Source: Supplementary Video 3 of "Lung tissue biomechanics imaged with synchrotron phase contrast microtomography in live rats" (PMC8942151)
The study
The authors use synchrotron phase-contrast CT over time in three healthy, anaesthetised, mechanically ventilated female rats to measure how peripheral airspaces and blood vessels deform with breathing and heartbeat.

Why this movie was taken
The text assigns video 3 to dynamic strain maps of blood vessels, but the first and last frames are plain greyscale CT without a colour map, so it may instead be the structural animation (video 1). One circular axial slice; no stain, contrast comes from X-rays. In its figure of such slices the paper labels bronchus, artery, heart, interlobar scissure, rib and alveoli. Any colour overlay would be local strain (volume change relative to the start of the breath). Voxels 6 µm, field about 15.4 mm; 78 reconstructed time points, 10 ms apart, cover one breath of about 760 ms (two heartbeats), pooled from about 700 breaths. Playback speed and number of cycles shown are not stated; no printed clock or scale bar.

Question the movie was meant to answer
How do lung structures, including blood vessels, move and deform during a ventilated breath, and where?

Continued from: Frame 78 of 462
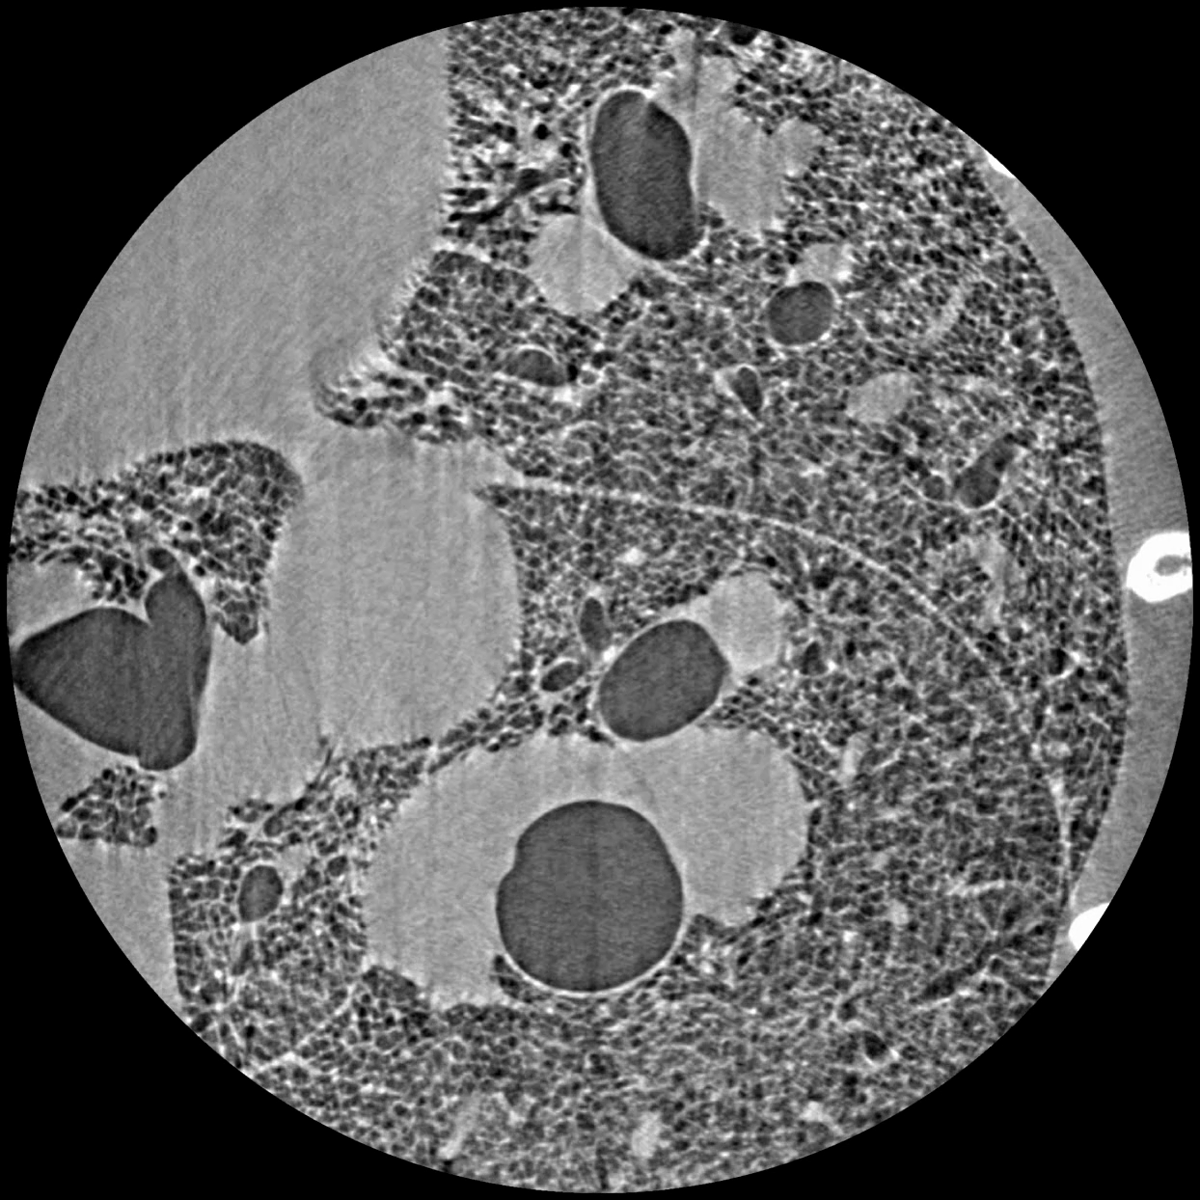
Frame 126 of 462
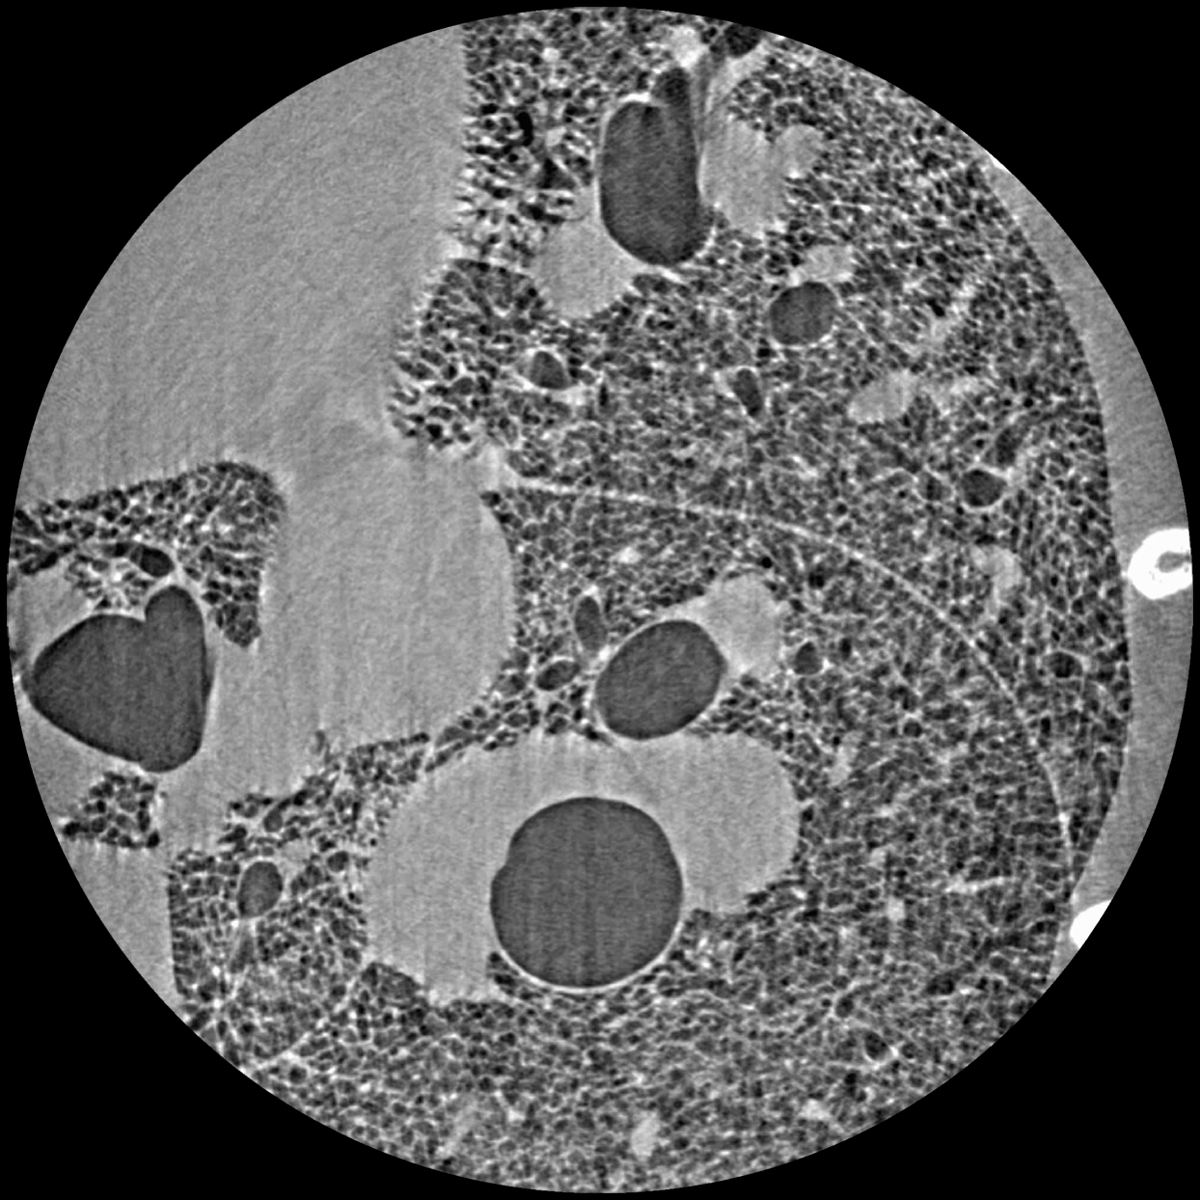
The heart now appears to be taking back space from the lung, which reverses the earlier trend. The upper-lobe tip first holds, then withdraws by nearly 1 mm, mostly late and abruptly. The border above it retreats about 0.25 mm, and the lung on the heart's other side yields a similar distance. Retreat on both faces of the heart fits a filling cardiac chamber. Deflation is less likely because the chest-wall border does not move inward and the largest bronchus is no narrower. The last remnant of the tip fades rather than folds, so part of it probably left the slice.

This weakens my inflation reading: a contracting heart probably drove much of the tip's earlier advance. If the movie covers one breath, about 210 ms have passed, so a reversal suits the heartbeat, while slower inflation could continue beneath it.

Upper-lobe bronchi near the heart follow by only 0.1–0.15 mm, so the push fades with distance. The airway near the ribs becomes round as its limb separates, again probably a branch point crossing the plane.

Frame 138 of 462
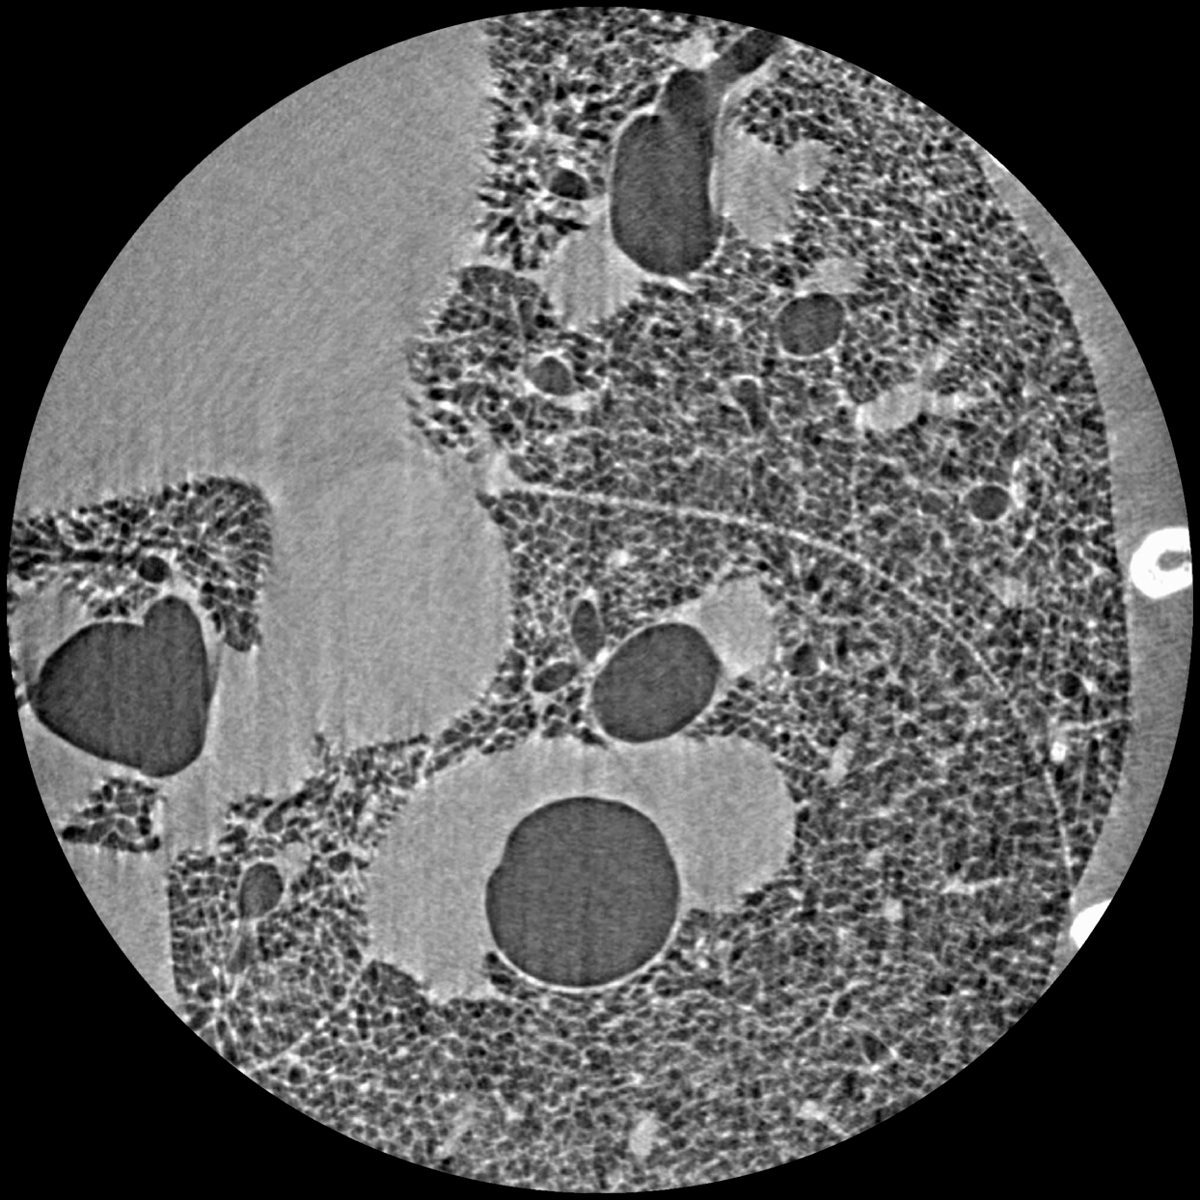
The heart keeps taking space from the lung, supporting the filling-chamber reading. The lung retreats on both faces of the heart, by about 0.25–0.35 mm along the upper-lobe border and 0.2 mm on the other side. The change comes in two steps, together about 20 ms if the movie covers one breath, which suits a heartbeat.

The upper lobe now passes this push deeper than I described before: its airways shift roughly 0.1–0.2 mm, even near the ribs, reversing their earlier drift toward the heart. The fissure and lower-lobe bronchi move much less, so the parenchyma between is probably compressed or sheared, although oblique through-plane sliding could mimic this. The ribs and largest bronchus stay nearly unchanged, so deflation still lacks support but is not excluded.

New branches meanwhile cross the plane. The large upper-lobe bronchus joins a side airway, a round lumen appears beside the heart, and a nearby vessel lengthens toward its branch. These probably reflect transport, rather than airway opening or vessel distension.

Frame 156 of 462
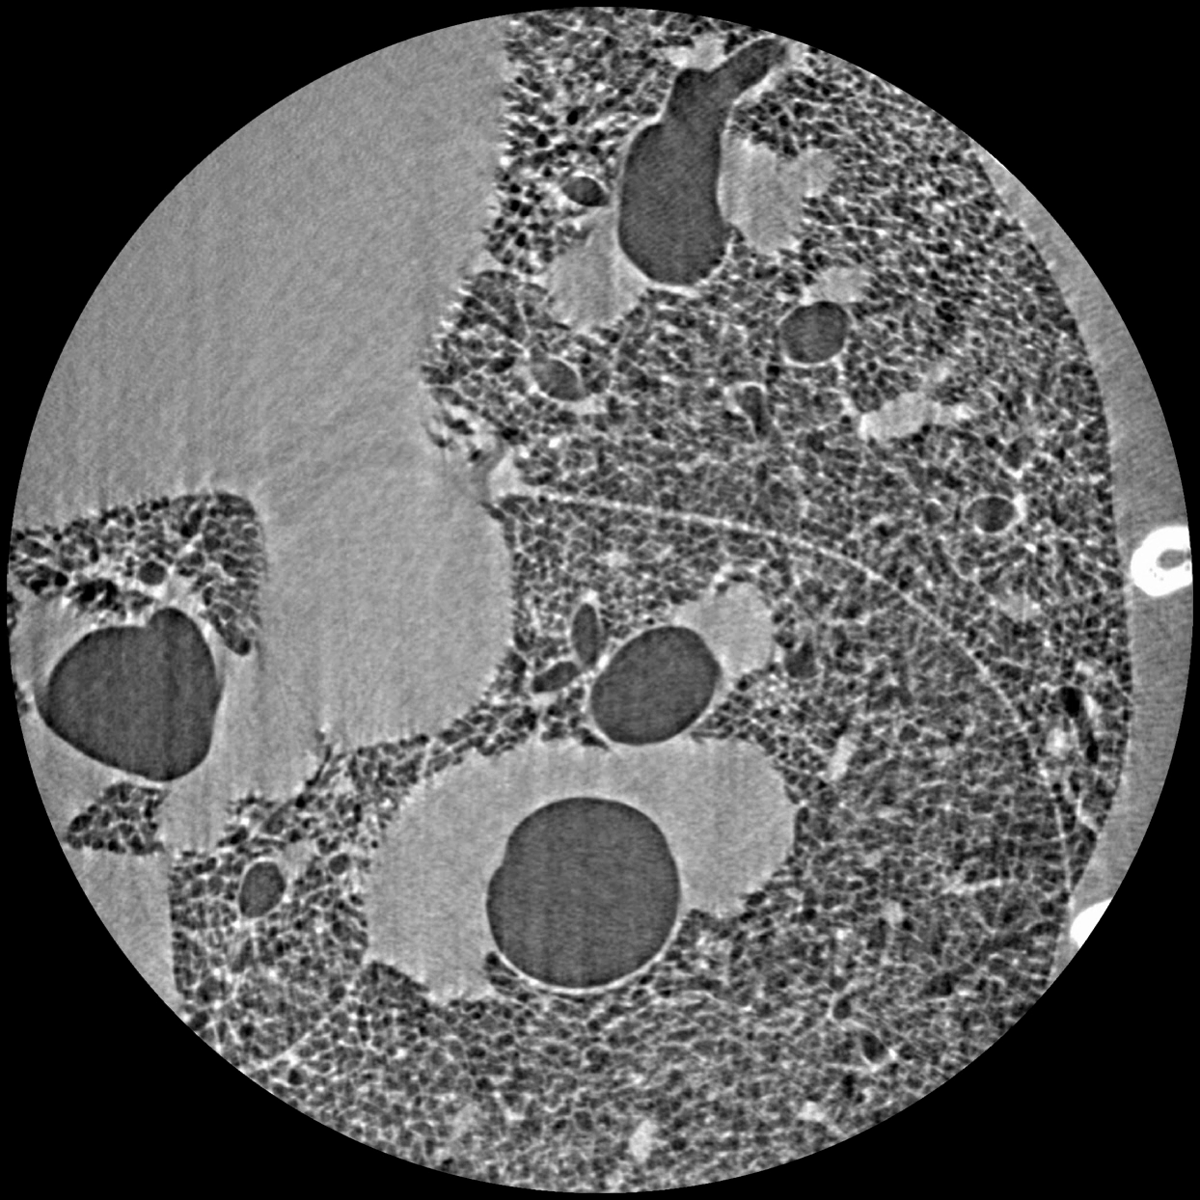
The heart is still pressing into the lung, though probably more slowly. Its upper-lobe border retreats another 0.2–0.25 mm, and the lung on the heart's other side yields about 0.2 mm. This takes three steps, about 30 ms if the movie covers one breath, against 20 ms for a similar change before. A chamber approaching full volume could slow like this, but a different heart level could too.

The upper lobe is both compressed and sliding. The small airway beside the heart moves nearly as far as the border and the main upper-lobe bronchus only about 0.1 mm, so the tissue between shortens. Yet the airway near the ribs shifts about 0.15 mm, mostly along the chest wall. The ribs probably block outward motion and redirect the lobe sideways, so the push does not simply fade with distance. The lower-lobe and largest bronchi barely respond.

The upper-lobe bronchus now opens broadly into its side airway, and an elongated airspace appears near the ribs. Both probably reflect continued sliding through the plane; deflation remains unproven.

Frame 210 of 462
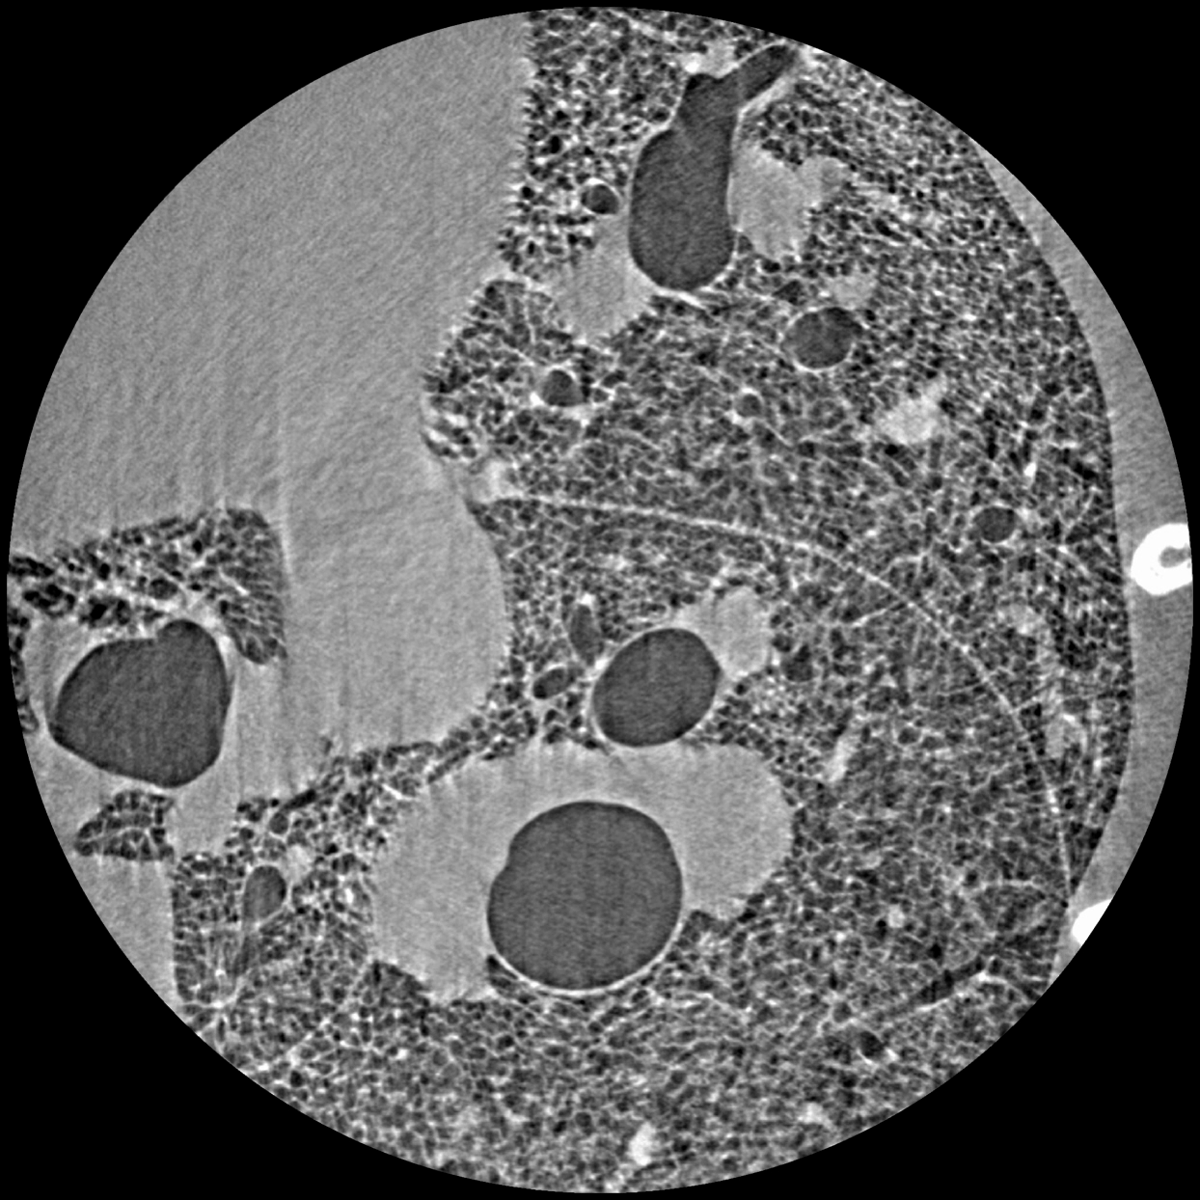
The heart now nearly pauses in its push on the lung, then delivers one quick shove. Until about frame 195 (65 ms if the movie covers one breath) its borders only creep. By frame 210, three steps later, the upper-lobe border has retreated about 0.2 mm in total and lung on the heart's other face about 0.3 mm. The rounded body narrows by roughly 0.4 mm in the same steps, as lung on its far side moves in about 0.3 mm. An atrium emptying into a ventricle after slow filling could explain this opposition, so the body is perhaps an atrium, though a shifted slice level could mimic it.

The shove also carries lung along the body axis, unevenly. An upper-lobe vessel loses its branches, and the alveolar pattern changes in the upper lobe and in the medial lung beyond the largest bronchus, while the lower lobe hardly changes in these steps. That pattern favours the heart.

Breathing acts more slowly. The lower lobe's lengthwise airway near the ribs had already entered by frame 182, as an airspace beside the chest wall faded. The rib section facing the fissure has crept about 0.17 mm since frame 24 and the chest-wall border a similar distance outward, and both now nearly stop, so the lung is probably near full inflation. The study's companion airspace strain movie is also at its plateau here.

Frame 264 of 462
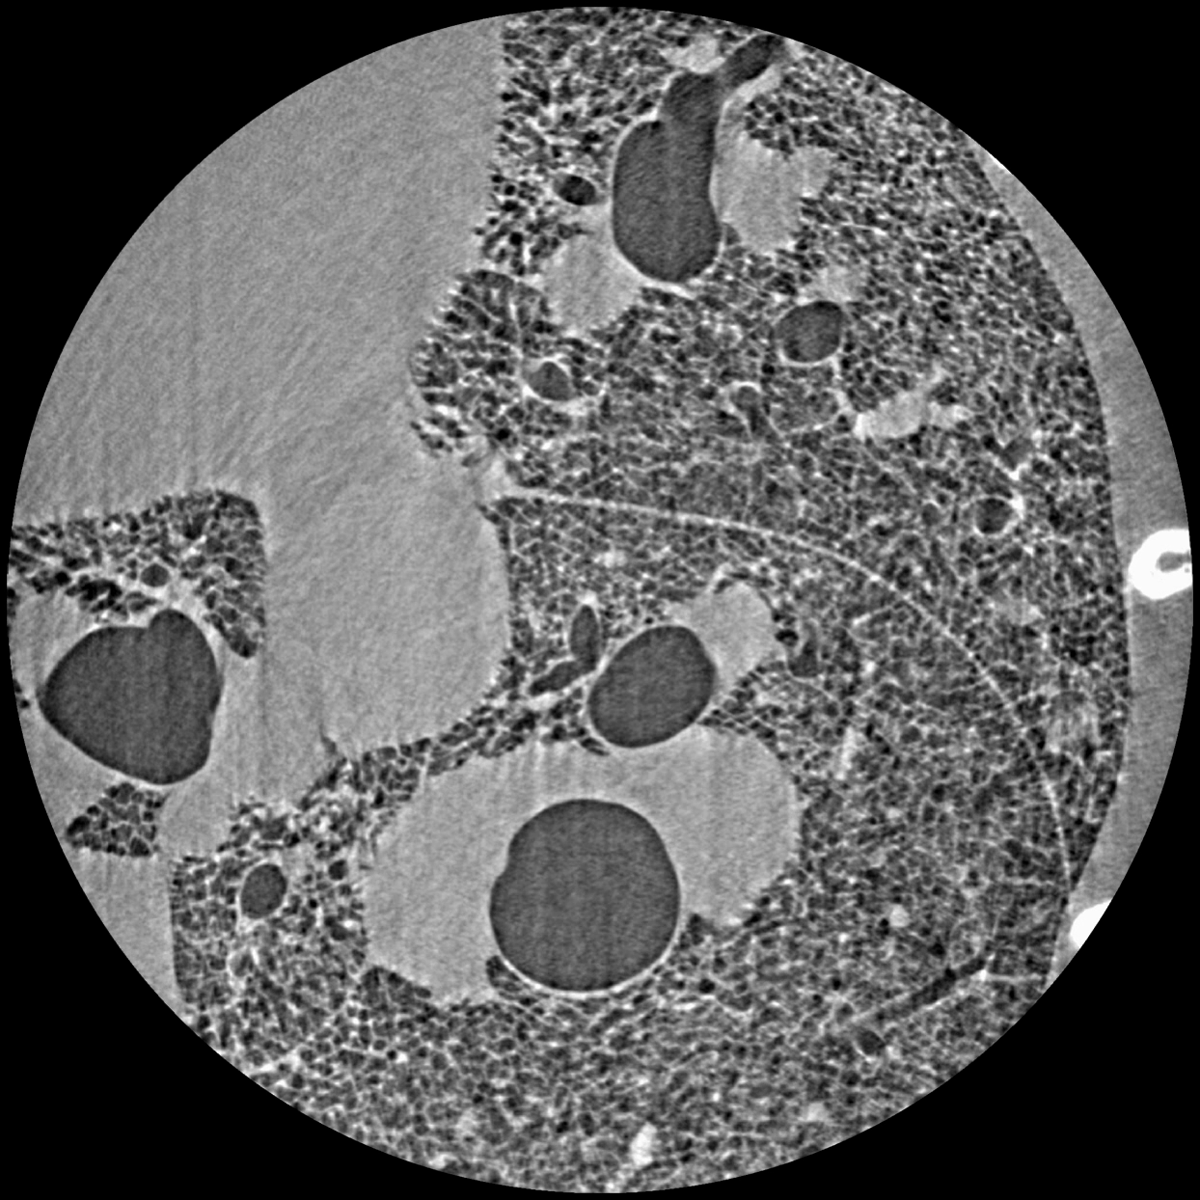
The heart has probably begun another contraction, giving space back to the lung after a brief pause. Its final push eases out by about frame 228; from frame 234 the borders turn, creeping at first and quickening after frame 252. Between frames 228 and 264 the upper-lobe border advances about 0.4 mm and lung on the heart's other face 0.35–0.4 mm, much of the latter by frame 252. The main upper-lobe bronchus follows by about 0.2 mm, smaller airways by slightly less. Meanwhile the rounded body regains about 0.3 mm of width, fastest after frame 246. That reversal strengthens the atrium guess: a filling atrium beside an emptying ventricle, although a shifted slice level remains possible. The previous advance began about 230 frames ago, matching the expected two heartbeats per breath.

The ventilated breath turns as well. The rib section facing the fissure, nearly still since about frame 200, goes back by about 0.07 mm from frame 252, and the chest-wall border moves inward by about 0.05 mm. Deflation has therefore probably begun, close to the start of this contraction.

Two small airways beside the lower-lobe bronchus join, and an upper-lobe vessel lengthens sideways in the late step. These are probably branch points crossing the plane.

